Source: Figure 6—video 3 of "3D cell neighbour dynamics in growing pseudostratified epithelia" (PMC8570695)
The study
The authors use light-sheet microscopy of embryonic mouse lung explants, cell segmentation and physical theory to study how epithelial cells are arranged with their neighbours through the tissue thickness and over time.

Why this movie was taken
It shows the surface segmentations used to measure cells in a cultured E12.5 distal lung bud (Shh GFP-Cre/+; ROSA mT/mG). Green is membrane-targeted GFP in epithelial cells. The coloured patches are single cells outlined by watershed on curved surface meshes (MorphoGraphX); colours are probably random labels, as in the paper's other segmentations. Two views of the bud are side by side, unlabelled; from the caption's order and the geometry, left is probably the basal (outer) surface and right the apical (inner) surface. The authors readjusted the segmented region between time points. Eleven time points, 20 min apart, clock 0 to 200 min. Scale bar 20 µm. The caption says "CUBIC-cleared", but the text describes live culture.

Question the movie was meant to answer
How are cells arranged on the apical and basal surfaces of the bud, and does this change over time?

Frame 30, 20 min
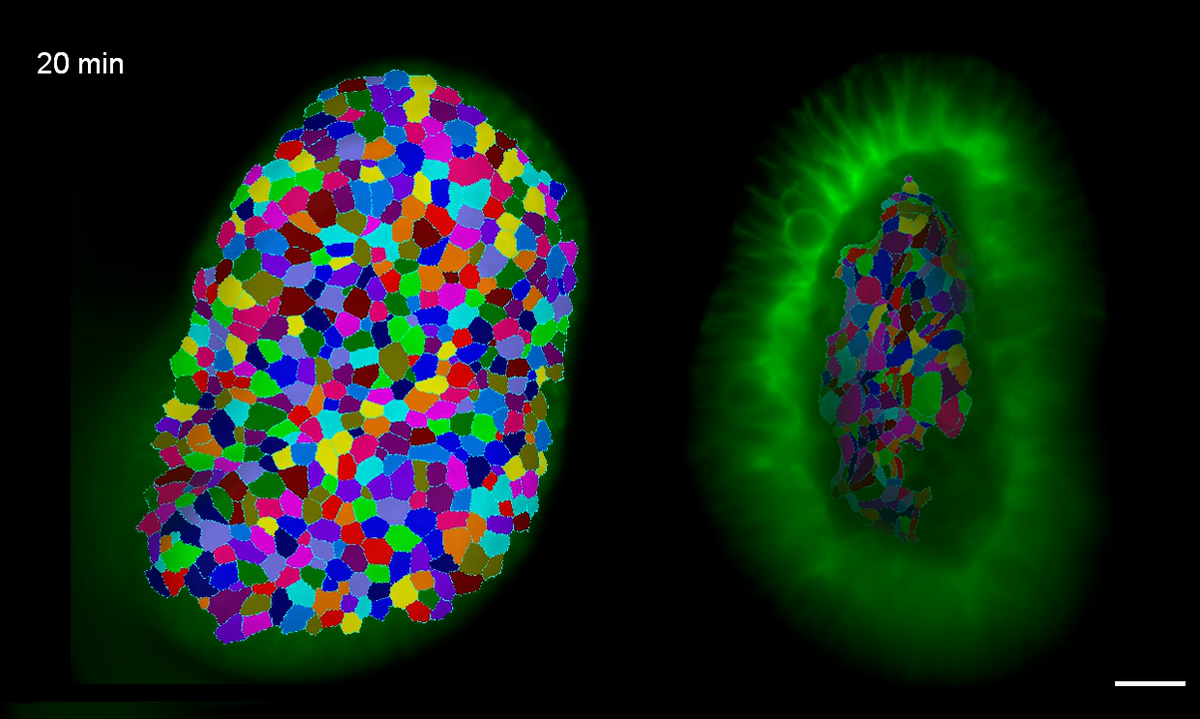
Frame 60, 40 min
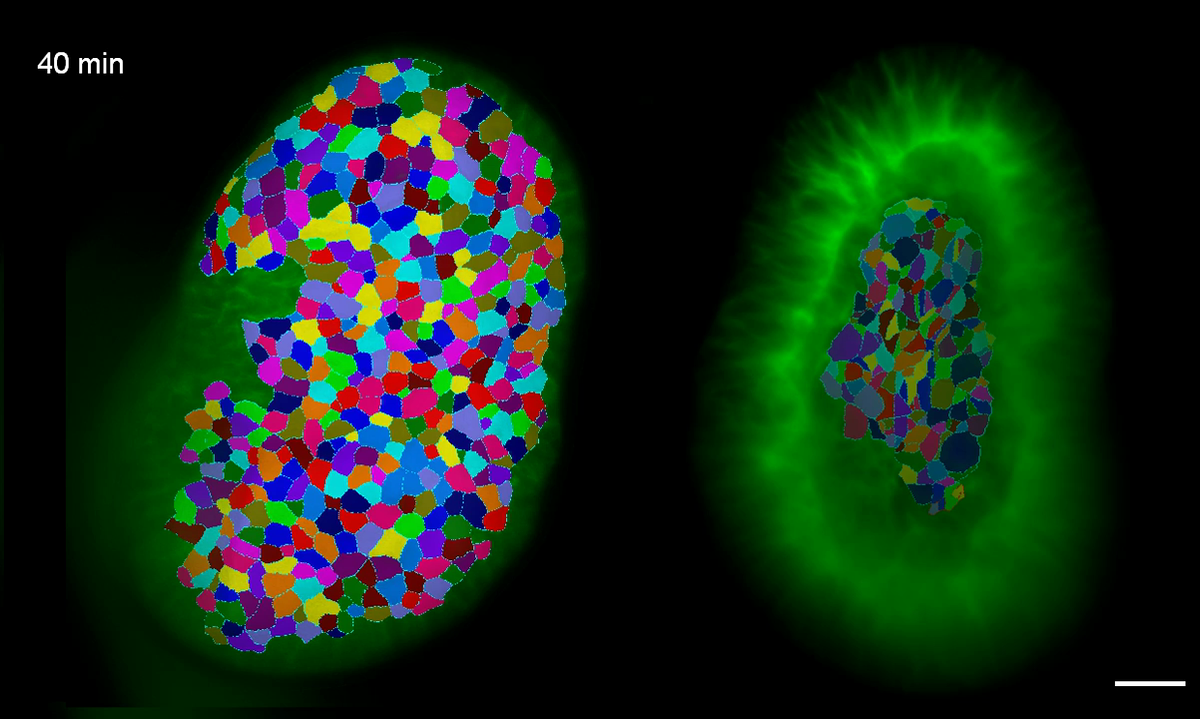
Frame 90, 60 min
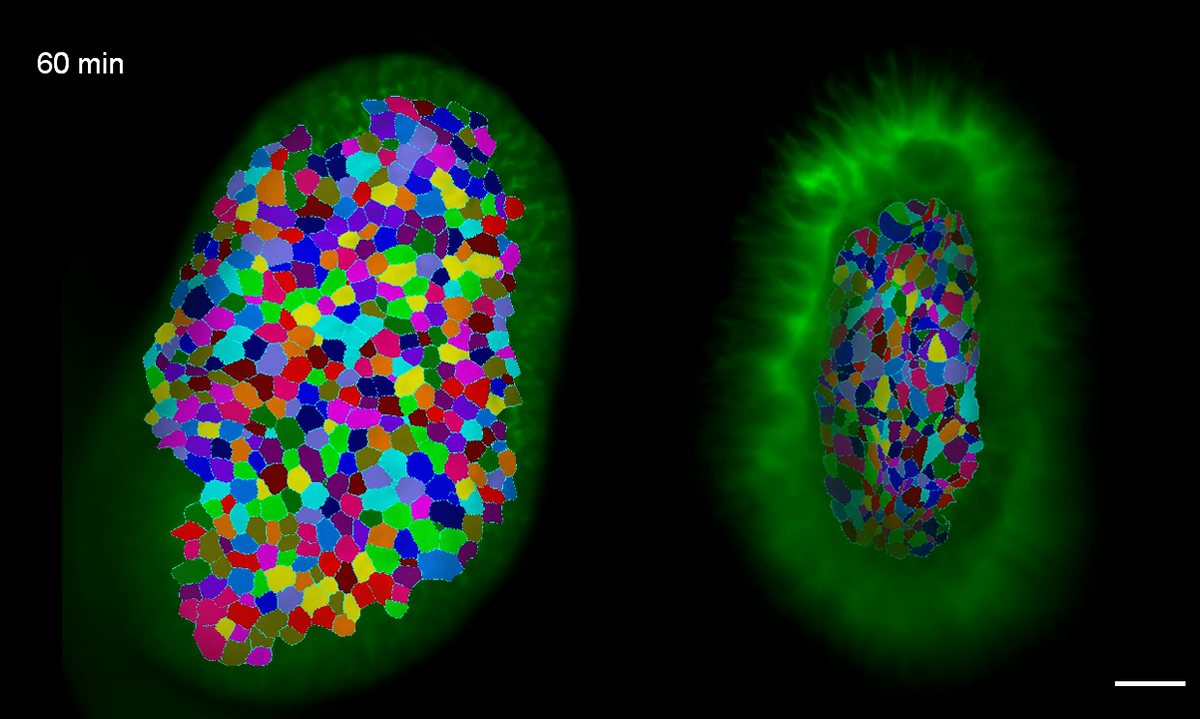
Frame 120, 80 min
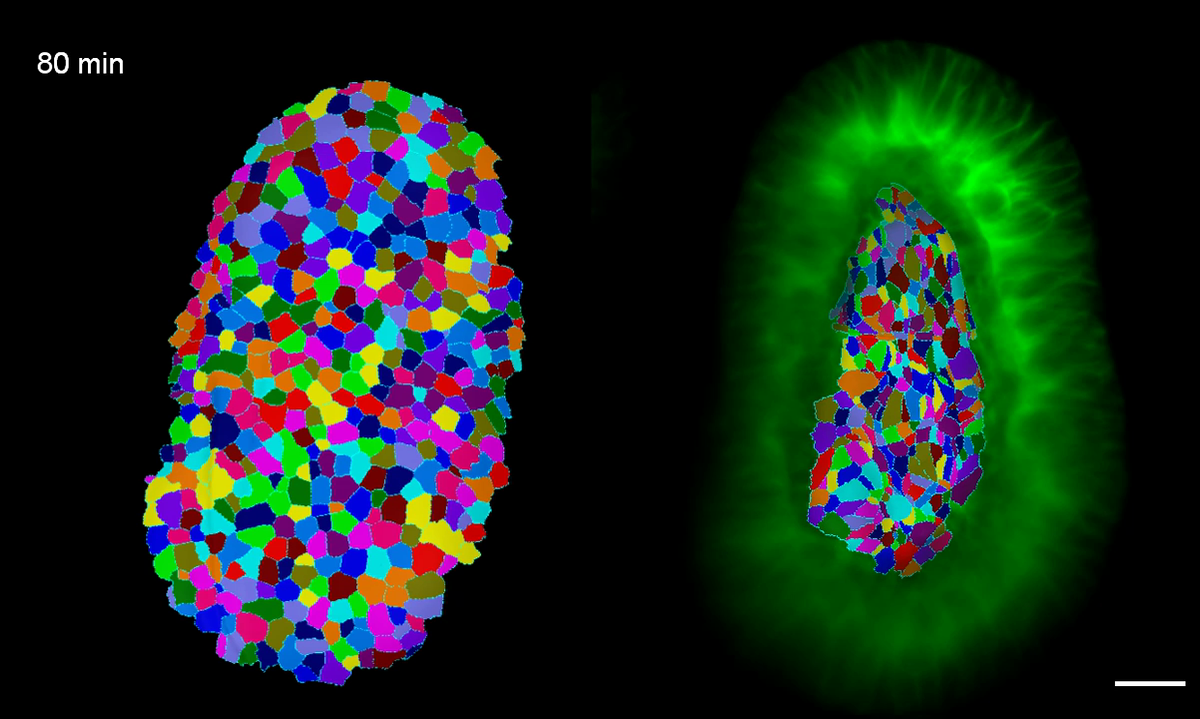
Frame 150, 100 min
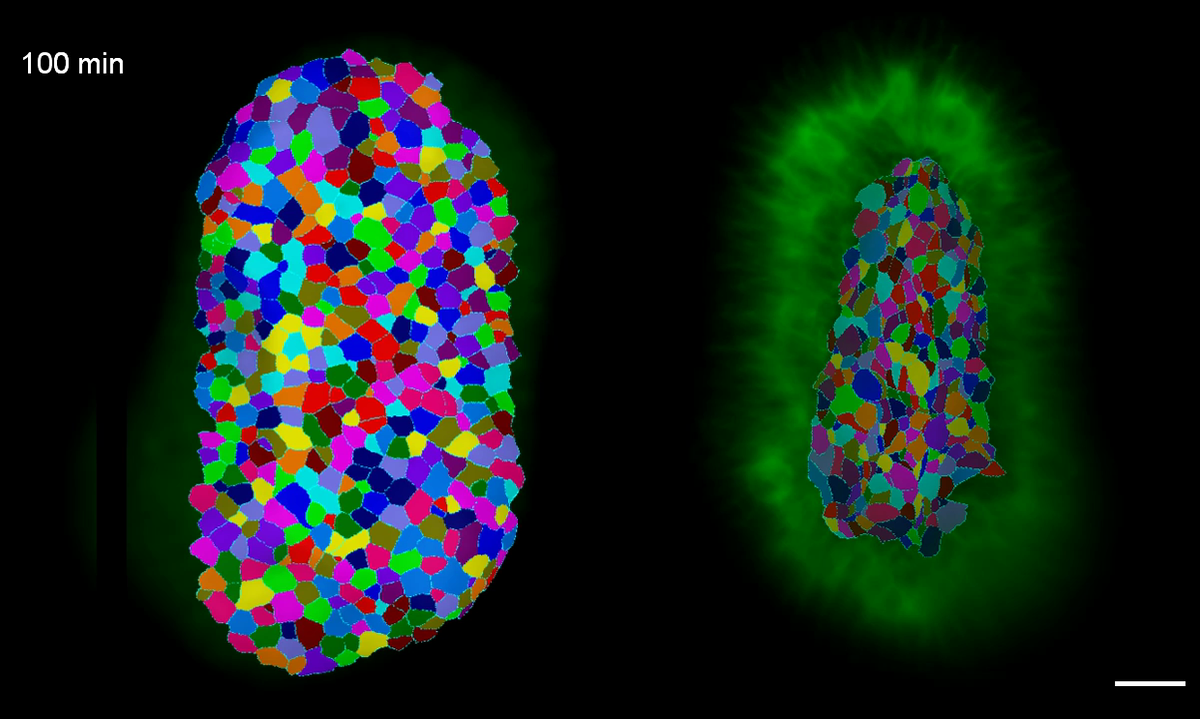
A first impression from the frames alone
Apical faces are stretched along the tube while basal faces are not: possibly a geometric result of wrapping the cells round a narrow lumen. From 20 min onward many lumen-facing outlines are narrow and lie along the long axis, most strongly at 160 min, while basal outlines stay compact. The notes offered tension or fluid shear. A simpler cause was not considered. In a tube, the inner circumference is much shorter than the outer one but the axial length is similar. Tapering from base to apex would therefore squeeze a cell mainly around the circumference and leave its apical face axially elongated, with no active force. Three things fit: the bud section looks roughly twice or more as wide as the lumen patch, typical apical area is about one half to one third of basal area, and faces near the end away from the tip look more compact at 120 min, where a cap would squeeze both directions. If so, the useful quantity is the mismatch. Elongation below the inner/outer radius ratio would suggest that neighbour exchanges through the thickness relax shape, and elongation above it would suggest real axial stress. This geometric reading is inference.

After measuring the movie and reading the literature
Lumen-facing cell faces stretch along a splitting bud
In one cultured mouse lung bud, 919 of 1,443 measured lumen-facing outlines point along the bud's long axis and are on average 1.2 to 1.6 times longer along it than across it, while outer outlines are nearly unstretched; why is untested, and the long axis is probably the direction in which the tip is splitting rather than a straight tube.

Two tests that the geometric explanation needs came out against it, and others could not be run. Over time, elongation did not follow the estimated circumference ratio (rho 0.45, p=0.17), and near-apical slices of one fixed tube showed none (0.84-0.94; a check, a weak test). The curved meshes, and flow or myosin perturbation, were not available.

Every epithelial cell in this lung bud has an outer (basal) face and an inner (apical) face on a narrow lumen. The first reader saw that apical faces look stretched along the bud. In the displayed outlines this is so: 919 of 1,443 apical outlines lie within 30 degrees of the bud axis, against 1,316 of 3,793 basal ones, close to chance. The apical axial/transverse ratio is 1.23 to 1.60 at 11 of 11 time points; the basal ratio is 0.95 to 1.06. A segmentation-free count agrees, rotation reverses it, and artificial squeezes are recovered. The centre of the patch is as elongated as its flanks, so edge foreshortening is not the cause. Loosening the filters leaves the apical result but raises basal to 1.02-1.10. The stretch is already present at 0 min. The apical meshes at 120 and 140 min appear to be the same, so there are about ten samples of one bud.

For geometry: the stretch is apical only, and the lower end is less stretched at ten of ten time points, though intervals separate at only three. Against: the upper end is more stretched than the middle at four of nine, and the observed stretch lies below rough wrapping estimates at all 11. If geometry is the source, rearrangement through the thickness, which the paper documents, must relax much of it. That is inference.

One premise needs correction. Figure 6a's drawings and the ten-hour movie show a bud widening into two rounded ends; its 'tube axis' is probably the splitting axis of a tip seen end-on. That weakens luminal flow along a stalk as a cause and keeps growth or tension during splitting alive.

The source paper has the geometric theory, but I found no face orientation in the parts viewed. Conrad 2021 describes longitudinal cell-shape bias in lung tubes; Gomez-Galvez 2018 supplies the radius-ratio mechanism. What is left as new is the apical-only orientation in this one bud: a new case of a known kind. The decisive test is to measure face orientation on the curved meshes against both local curvatures in several buds and true stalks.

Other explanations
1. Active or growth-driven stretch of the splitting tip, about 25%. For: the bud lengthens and indents. Against: basal faces do not stretch; time trend rho 0.54, p=0.09 with one duplicated mesh; drop at 200 min. Not tested directly.
2. Longitudinal apical force or a response to luminal flow (Conrad 2021), about 15%. For: that paper links longitudinal apical force to cell-shape bias. Against: the long axis here is probably not a stalk's flow axis. No flow or force is measured here.
3. Projection, mesh or segmentation artefact, about 20%. For: narrow lumen, blurred signal, 'minimal manual curation', one repeated mesh, no repeat in the fixed tube. Against: central third equals flanks, two methods agree, and rotation, squeeze and filter controls pass. A fault shared by all apical meshes cannot be excluded without raw data.

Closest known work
PMC8126414 (Conrad 2021; opened in passages), nearest on biology: longitudinal bias of cell shape and division in embryonic lung tubes, apical and basal shape distributions in an E11.5 tube (Fig 7C,D, figure not viewed), explained by longitudinal apical force or flow. Differs: tube rather than a probably splitting tip; wrapping geometry not tested against face orientation in what I read.
PMC6063940 (Gomez-Galvez 2018; opened in passages), nearest on mechanism: the basal/apical radius ratio changes cell aspect ratio and drives apico-basal neighbour exchange. Differs: Voronoi models and Drosophila tissue, no lung bud.
PMC8570695 (source; opened): curvature theory for edge motifs, no face orientation found.
PMC11112164 (sea star; abstract only): density and compaction affect scutoids.
Left as new: the apical-only orientation count in this one bud, and its probable alignment with the splitting axis.

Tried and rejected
- Edge foreshortening: central third equals flanks.
- Overlay, direction or filter bias: rotation and squeeze controls pass; apical result holds under three filters, while the loosest filter moves basal to 1.02-1.10.
- Elongation tracking circumference ratio over time: not shown.
- Repeat in a fixed tube: not found, 0.84-0.94.
- Isotropic upper cap: not found, 4 of 9 higher than the middle.
- Time trend as biology: not accepted; patches were re-chosen and 120 and 140 min share a mesh.
- In my first hand-in I gave 3 of 9 for the upper end; 4 of 9 is correct.

